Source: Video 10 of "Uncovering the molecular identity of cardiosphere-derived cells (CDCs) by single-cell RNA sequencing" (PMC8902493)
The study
The authors characterise CDCs, cells grown from human heart biopsies through a 3D sphere step with growth factors, and compare them with other heart cells. They also test what extracellular vesicles (EVs) released by CDCs or by cardiac fibroblasts (CFs), from infant or adult donors, do to other cells.

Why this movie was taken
By file order it belongs to the CF scratch assays (V8-13). A cell-free strip is scratched in a CF layer and filmed. The endothelial version, which this assay followed, used mitomycin C to prevent proliferation. Wells held growth medium (positive control), serum-free medium (negative control), or serum-free medium with infant or adult CDC- or CF-EVs; which condition this file shows is not stated. Whether these CFs are mouse or human is also unsure. Single panel, grey transmitted-light-type image, no fluorescent marker evident. The printed clock runs from day 0, 0:00 to day 2, 0:00 (48 h). A scale bar in µm is printed but hard to read.

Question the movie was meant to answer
How do the cells at the scratch edges behave over two days, and how does the cell-free area change, if at all?

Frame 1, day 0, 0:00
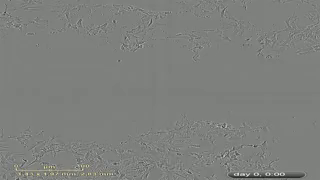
Cardiac fibroblasts, the heart's matrix-building stromal cells, have just had a strip of their layer scraped away, so two cell fronts now face each other across bare substrate. In other fibroblast cultures, cells at such an edge lose neighbour contact on one side, push out Rac- and actin-driven lamellipodia, without which wound closure largely fails (PMC3817791), grip through integrin adhesions and release their rear. They usually crawl as loosely connected individuals rather than as a sealed sheet, and serum speeds them up. The experiment asks whether growth medium, serum-free medium or EVs change this migration, though which one this well received is not stated. Division could also help fill the gap if mitomycin C was not used here.

At time zero the fibroblasts have not entered the gap, which is roughly 0.7 to 1.1 mm wide and empty apart from a few small isolated bodies, probably detached cells or fragments. By its printed 1.43 × 1.97 mm field, the picture appears squeezed about 2.4-fold across the wound, so cells look more parallel to the edges, and their advance smaller, than they really are. Both fronts are ragged, and the layer behind them looks like an open mesh of thin cells, although this strongly smoothed first frame may hide flat ones. Compact, high-contrast clumps at the lower margin may be cells rounded or heaped by the scrape.

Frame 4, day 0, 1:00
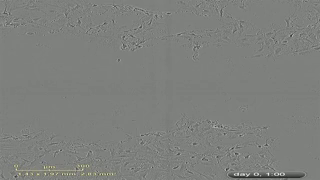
The fibroblasts have barely begun to close the gap. After an hour both fronts hold nearly the same ragged outlines, and the clump and the small protruding group on the upper edge are still in place. This fits a lag in which edge cells re-form adhesions and polarise their actin and microtubules before their bodies move; in other fibroblast cultures net advance often takes hours to show. Slow or absent migration in this condition cannot be excluded yet.

Behind the lower front, separate compact cell bodies now stand out amid faint texture, some of it in patches that looked empty at time zero, and the heaped clumps are less conspicuous. The cells may be respreading after the scrape, but the first frame was heavily smoothed by compression, so much of this could simply be detail that was hidden. Faint bodies in the gap, including one ahead of the lower front, could be loosely attached cells or debris, and I cannot show that they migrated there.

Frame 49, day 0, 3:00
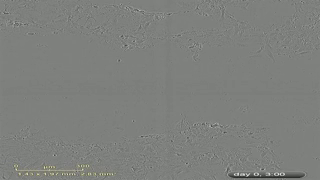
The fibroblasts still seem to be mostly in the preparatory phase of migration: three hours after wounding, neither front has made a clear net advance and the gap is about as wide as before. The clearest sign of exploration is at the far right of the upper margin, where a slender, spindle-shaped cell or process now points into the open space. A polarising fibroblast would probably extend such a process before its body follows, but a single example does not show that the front is moving.

Behind the lower front, the compact cell bodies fade progressively into finer texture over two hours. Cells flattening and re-gripping the substrate would lose contrast this way, although compression or focus could do the same, and the fading also affects cells far from the wound. The heaped clump at the lower edge persists, so my suggestion that it was respreading is not supported. The isolated bodies in the gap stay put, as expected of debris or non-migrating cells.

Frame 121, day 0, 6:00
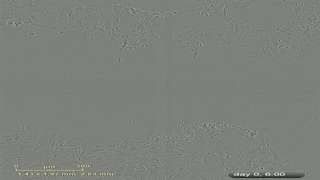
The fibroblasts are now reorganising more than they are migrating: cells reshape and line up within the layer while the gap stays about as wide as at three hours. On the right of the lower front, a compact cell or cluster appears by about four hours, and by six a narrow curved strand links it to the heaped clump, bordering a sparse patch behind. Similar strands sharpen around openings in the upper layer. Myosin-driven traction through cell contacts or shared matrix probably pulls cells into such cords, though alignment along a lifted sheet edge would look alike.

More slender spindle-shaped cells stand out behind the lower front, as expected of fibroblasts elongating and polarising, though many do not point toward the gap. The clump has loosened into a beaded row, so respreading there is more plausible than I last judged. The spindle at the upper right persists with little extension, and bodies in the gap remain stationary.

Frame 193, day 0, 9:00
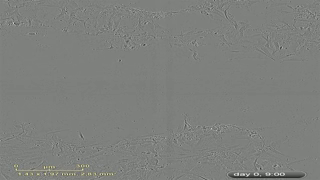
Individual fibroblasts at the lower front now begin probing the wound, while the front as a whole still barely advances. Left of the heaped clump, faint processes fan into the gap by seven hours; by nine, a distinct cell or small group stands there with a long process facing bare substrate and a forked base still joined to the layer. This is the shape expected when actin-driven protrusion extends the front while adhesions hold the rear. Further left, a compact spindle emerges at the margin between eight and nine hours. It could be a leader cell, or one contracting or rounding for division, and it shows no tracked advance.

At the upper right, the early spindle has hardly extended, but neighbouring cells sharpen around it, one lying along the edge rather than into the gap. Protrusion is therefore not uniformly directed. The curved strand persists without obvious further tightening, which weakens my idea of continuing traction-driven cord formation.

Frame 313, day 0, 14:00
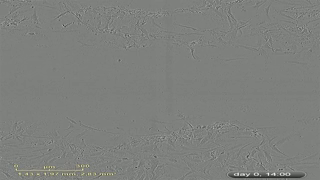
Migration has begun, but only a few fibroblasts are leaving the front, so the gap remains largely open. On the left of the lower front, the compact spindle holds its site until about ten hours, then its body moves roughly 100 µm into the gap by twelve, with a long thin curved shape trailing behind it. This is the travel expected of a leader cell, not passive contraction. By fourteen the trail is separate, a long curved cell beside a short outer spindle with another small cell behind it. The trail could be a follower, although a daughter cell cannot be ruled out.

The forked cell by the clump instead loses one limb of its base by about thirteen hours, thins and swings sideways with little forward gain, suggesting rear adhesions release faster than the cell progresses.

On the upper right, spindles that pointed into the wound disappear or realign, and slender cells now lie along the edge. Contact guidance or weak directional persistence could explain this. Around the curved strand at the lower right, elongated cells fan into the sparse patch, so dispersal now exceeds tightening there.

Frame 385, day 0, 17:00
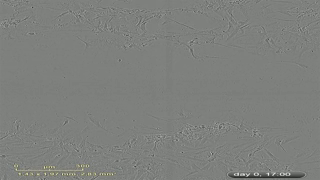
Single fibroblasts are now separating from their fronts and steering independently, which is typical mesenchymal crawling, while the gap stays largely open. At the left of the lower front, the three cells that have left the margin become distinct: a short outer spindle, a compact body that sharpens behind it by sixteen hours, and the slender oblique cell to one side. By seventeen the outer spindle lies across the tip of the compact cell. The oblique cell's tail is shorter, as expected when myosin pulls in the rear after the front grips. Nothing here shows whether a division produced any of them.

The forked cell by the clump loses its remaining visible link between fifteen and sixteen hours, leaving a small irregular body just ahead of the margin. Rear adhesion release could explain this, but so could a retracting process or a fragment left behind.

Exploration now involves both fronts. Along the upper one, a left-hand spindle sharpens and tilts toward the gap, and the far-right cell moves slightly outward. The central protruding cell instead bends its tip along the edge, so guidance toward bare substrate remains weak.

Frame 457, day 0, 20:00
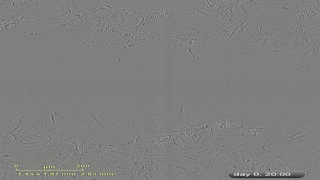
The lower front is now recruiting more migrating fibroblasts, while the gap remains mostly bare. The small body ahead of the clump gathers from an irregular patch into a compact, upright spindle by nineteen hours and shifts slightly outward, so it is more likely an intact crawling cell than the fragment I allowed for. At the clump's right end, a cell extends a process into the gap from a splayed base, probably an actin-driven protrusion anchored by rear adhesions.

On the left, the compact cell becomes small and dense at nineteen hours and stretches again by twenty, while the thin outer cell lying over its tip swings out as a second arm. Because two shapes were already there at seventeen hours, contraction and respreading beside a neighbour explains the pair better than mitotic rounding and division. The other, oblique spindle gains little ground.

The upper front advances less: its left-hand spindle swings toward the edge, and the central protruding cell's sideways tip shortens. Protrusions there are not yet converting into sustained travel.

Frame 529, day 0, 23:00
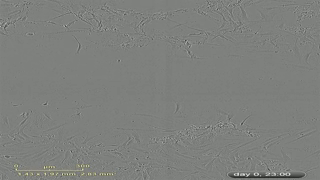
The fibroblasts are now turning exploration into real travel on the left of both fronts, though too few move to narrow the gap much. The upper left-hand spindle, which I described as swinging toward the edge, branches at 21 hours, then loses the fork and becomes a single curved cell pointing into the wound, its tip further out by 23. Competing protrusions, with one winning as Rac activity and adhesion concentrate there, would produce this turn.

Opposite, the two diverging arms are clearly separate cells by 21 hours. One moves outward and ends dense and compact, while the other stays behind; contraction or mitotic rounding could explain the dense shape. The neighbouring oblique spindle pulls in its long tail and becomes a branched cell further out, consistent with rear release and repolarisation.

At the clump's right end, the splayed base gathers into a dense body that tilts sideways without advancing, and a second forked process appears beside it. The isolated upright spindle creeps outward at only about 10 µm per hour with a slight sideways shift, so crawling speed and direction remain individual.

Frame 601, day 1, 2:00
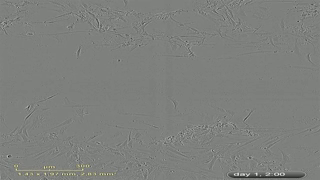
Fibroblasts ahead of both fronts are now working through the crawling cycle of branching, choosing a direction and pulling in the rear, yet the gap stays largely bare past 24 hours. The upper left-hand cell keeps its long curved tail until midnight, then shortens by one o'clock into a compact spindle with its tip slightly further out. This fits adhesion release and myosin contraction bringing up the rear.

The isolated spindle beyond the clump splits into two outward arms, and by two o'clock one dominates and tilts it sideways. Competing protrusions probably decide each turn, and meanwhile the cell still gains about 50 µm outward in three hours.

At the lower left, the dense cell gives way to a small branched shape and then to a long, thin cell reaching obliquely outward from the same spot. Contraction and respreading is more likely than mitosis, since no clear daughter pair appears, though crowding leaves identity uncertain. At the clump's right end, the tilted cell straightens and edges outward while its forked neighbour fades, through retraction or flattening. Along the upper edge, slender cells still lie parallel to the wound.

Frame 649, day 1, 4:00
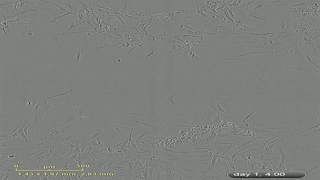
Migration is speeding up for single fibroblasts on the left of the lower front, while both fronts hold and the gap stays largely bare. The long, thin cell there shifts its whole body, tip and tail together, so protrusion and rear release are now coupled. It travels obliquely, about as far across the wound as along it. A bright, dense body still sits behind it, but this one was already there beside the cell that condensed, so the thin cell can still be that cell respread. In the last hour a neighbouring spindle disappears and small compact bodies lie nearby, through contraction, rounding or possibly division.

At the clump's crest, a sharp spindle reappears where the forked cell faded and edges outward, with a second process beside it by four o'clock. That fits flattening and re-narrowing better than loss. The isolated cell becomes star-shaped, probably reopening competition between protrusions.

Below the central upper front, a thin cell lying along the edge is replaced by a compact spindle at its end, probably by myosin shortening. The far-right cell lengthens into the gap.

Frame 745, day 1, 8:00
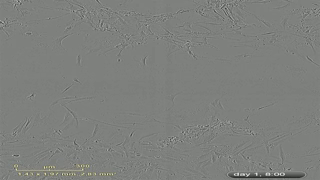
The lower-left fibroblasts now travel as a loose group, making the gap narrower there, while most of it stays bare. The leading thin cell, which had been crossing obliquely, steers more steeply across the wound from about six o'clock; by eight its shorter spindle is further out, with a small body near its tip. That body could be part of the cell or a separate one. Behind it, the dense cell also moves outward, and long cells appear where small bodies lay. Respreading and recruitment from behind could explain these extra cells; division remains possible.

At the clump's right end, the stretched cell gives way to an outer spindle and a branched body nearer the margin, so either one cell separated from a neighbour or it divided. The isolated star-shaped cell resolves into a curved front and long tail, again choosing one axis with little travel.

On the upper side, the central compact spindle turns toward the gap and advances about 75 µm, supporting repolarisation after its shortening.

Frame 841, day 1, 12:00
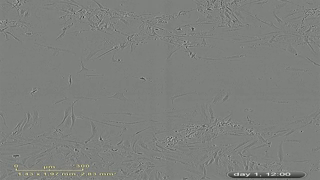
The fibroblasts are now spreading through the gap as scattered individuals, and on the left cells from opposite fronts nearly meet, though most of the wound is still bare. The upper central cell makes the clearest run, about 190 µm in four hours: it lengthens toward the gap by nine o'clock, becomes wedge-shaped, gathers compactly by eleven and is still compact, further out, at twelve. Contraction probably brings up its rear before it repolarises.

The upper left spindle also keeps its course, and by twelve its forked front lies only about 40 µm from the lower-left spindle, which has edged outward and turned upright. The small body near the lower cell's tip becomes a thin cell lying along the wound, so it was probably separate. Behind them, two fibroblasts straighten across the gap, and a broad, flat cell spreads ahead of the margin. The outer spindle beyond the clump's right end fades, by flattening or retraction.

Within the upper layer, one of the compact bodies visible at eleven is followed by two at twelve. This is a better candidate for division than earlier ones, but neighbouring cells rounding or dying could look alike.

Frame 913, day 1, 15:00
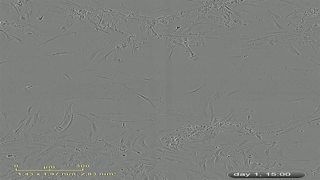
The fibroblasts are now crossing the middle of the wound as polarised single cells, so the left half is thinly occupied while the right stays mostly bare. On the left, the two that nearly met stop advancing: the upper one thins, loses its forked front and lies flat along the wound by three o'clock, while the lower one tilts and shortens. Contact inhibition of locomotion, first described in heart fibroblasts (PMC4509518), would do this, though no touch is visible and a chance turn remains possible.

The broad, flat cell ahead of the lower margin becomes triangular by one o'clock, then narrows into a sharp oblique spindle by two, and lengthens. Probably one protrusion wins while RhoA and myosin pull in the others. The isolated curved cell beyond the clump straightens, then shortens from behind with its body displaced obliquely outward, so it now travels. The compact mid-gap cell instead stretches into a thin, faint spindle by one o'clock and barely moves. Along the upper front, the long process beside the central protruding group disappears by two o'clock, probably by retraction.

Of the two compact bodies in the upper layer, one fades while the other stays dense. Daughters usually respread together, so my division suggestion is weakened; the persistent one may be dying or poorly attached.

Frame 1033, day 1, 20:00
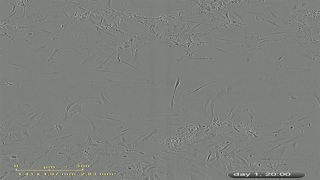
The fastest run yet is by a fibroblast that heads straight for the opposite front, yet gap coverage hardly improves. The oblique mid-gap spindle pulls into a broad, branched shape by 16:00, repolarises, then runs outward from 17:00 with a widened leading end, its body gaining about 220 µm between 16:00 and 20:00. Its trailing process stretches to 19:00 and shortens by 20:00, as expected when protrusion outpaces rear release until myosin catches up. The isolated spindle beside it mainly lengthens, showing how individual the response is.

At the lower left, a rounded, dense body at 17:00 is followed at 18:00 by two compact ones, then by a branched cell and a small spindle side by side at 19:00. That order would fit division, but a faint triangular cell nearby vanishes when the second body appears, so two cells contracting and respreading fits as well. Left of the upper centre, two cells extend long processes into the gap, while the central group's new process runs along the wound.

The curved strand at the lower right breaks into separate cells, supporting dispersal. The persistent dense body in the upper layer fades, so respreading or detachment is now as plausible as my suggestion of death.

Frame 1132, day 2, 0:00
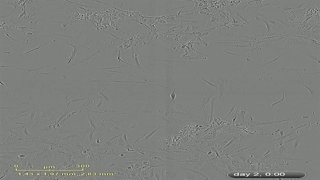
After two days the fibroblasts have sparsely colonised the wound without closing it: single cells are scattered through the gap while both fronts lie near their original lines. The mid-gap spindle pulls in its trailing process by 21:00 and pauses, then by 23:00 its bulk shifts toward the former rear. By midnight the old leading end has retracted and the cell is compact, its body about 140 µm back from where it stood at 20:00, so its directional run was only temporary. Probably its front adhesions weakened and myosin drew the cell back. Its neighbour shortens, then re-extends along a very different axis, another loss of polarity.

On the right, a small body in the gap stretches into a curved spindle and shifts along the wound, showing recruitment there too. The dense group at lower left opens into elongated cells, favouring respreading.

Weak recruitment, together with turning once cells are out in the gap, probably limits closure more than an inability to crawl. This cannot identify the treatment, and flat cells may be undercounted.

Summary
Cardiac fibroblasts at a wound crawl as individuals: actin-driven protrusions probably explore, adhesions grip, and myosin pulls up the rear. Here the scrape leaves two fronts facing a nearly bare gap about 0.7 to 1.1 mm wide (day 0, 0:00), and for about six hours the cells mainly reshape. By 9:00 single cells at the lower front send processes into the gap, and from 10:00 one body travels. Between 12:00 and 23:00 a few detach, branch and turn, with travel clearest on the left of both fronts. From day 1, 4:00 to 8:00 a loose group advances at the lower left, and through the second day more spindles cross the middle. Some hold their course: three tracked cells each gained 260 to 300 µm across the gap in 8 to 14 hours. Two opposing ones stopped when they nearly met around day 1, 12:00, and a faster runner reversed after 20:00. By day 2, 0:00 scattered fibroblasts occupy much of the gap, somewhat more densely on the left, while the layer edges lie near their original lines. Division was never shown convincingly.

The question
The movie answers the behavioural part clearly and the area part partly. Edge fibroblasts leave singly after a delay of many hours and do not advance as a sheet. By a texture measure, cells cover under 1% of the original gap at day 0, 1:00, about 2% at 9:00, 8% at 23:00, 11% at day 1, 8:00 and 18% at the end. The measure widens sharp cells and misses flat ones, so it is approximate. The cell-free area therefore falls modestly, and the wound stays unclosed. Two sister movies end at about 18 and 24% by the same measure, so this well is not unusual, but their conditions are also unknown. Without the treatment, controls or mitomycin C status, this movie cannot show an EV effect or separate migration from proliferation.

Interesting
1. Fibroblasts in the gap point into the wound more than the picture suggests. The display appears squeezed about 2.4-fold across the wound; once this is undone, roughly half to two thirds of elongated cells in the final gap lie within 30 degrees of straight across, against a third expected by chance. Faint cells along the upper edge remain parallel to it. Polarisation away from the crowded margin is a likely cause. I am fairly sure of the tilt, not the cause. Golgi or centrosome labelling, and the full-resolution images, would test it.

2. Crawling speed may not be what limits closure. The tracked cells averaged about 20 to 35 µm per hour across the gap, against mean wound-edge rates of 28 in full serum and 11 when starved for human dermal fibroblasts (PMC7529912). Few cells leave, and some stop or turn mid-gap; contact inhibition of locomotion may explain the pair that halted about 40 µm apart, but that is one case. Tracking labelled nuclei and membranes would test it.

3. The heaped clump on the lower front persists for 48 hours while neighbours leave. It may be an adhesive fibroblast aggregate resisting dispersal, or dying cells and debris. Its persistence is clear; its nature is uncertain. Live/dead dye, nuclear labelling and cadherin or matrix staining would distinguish these.

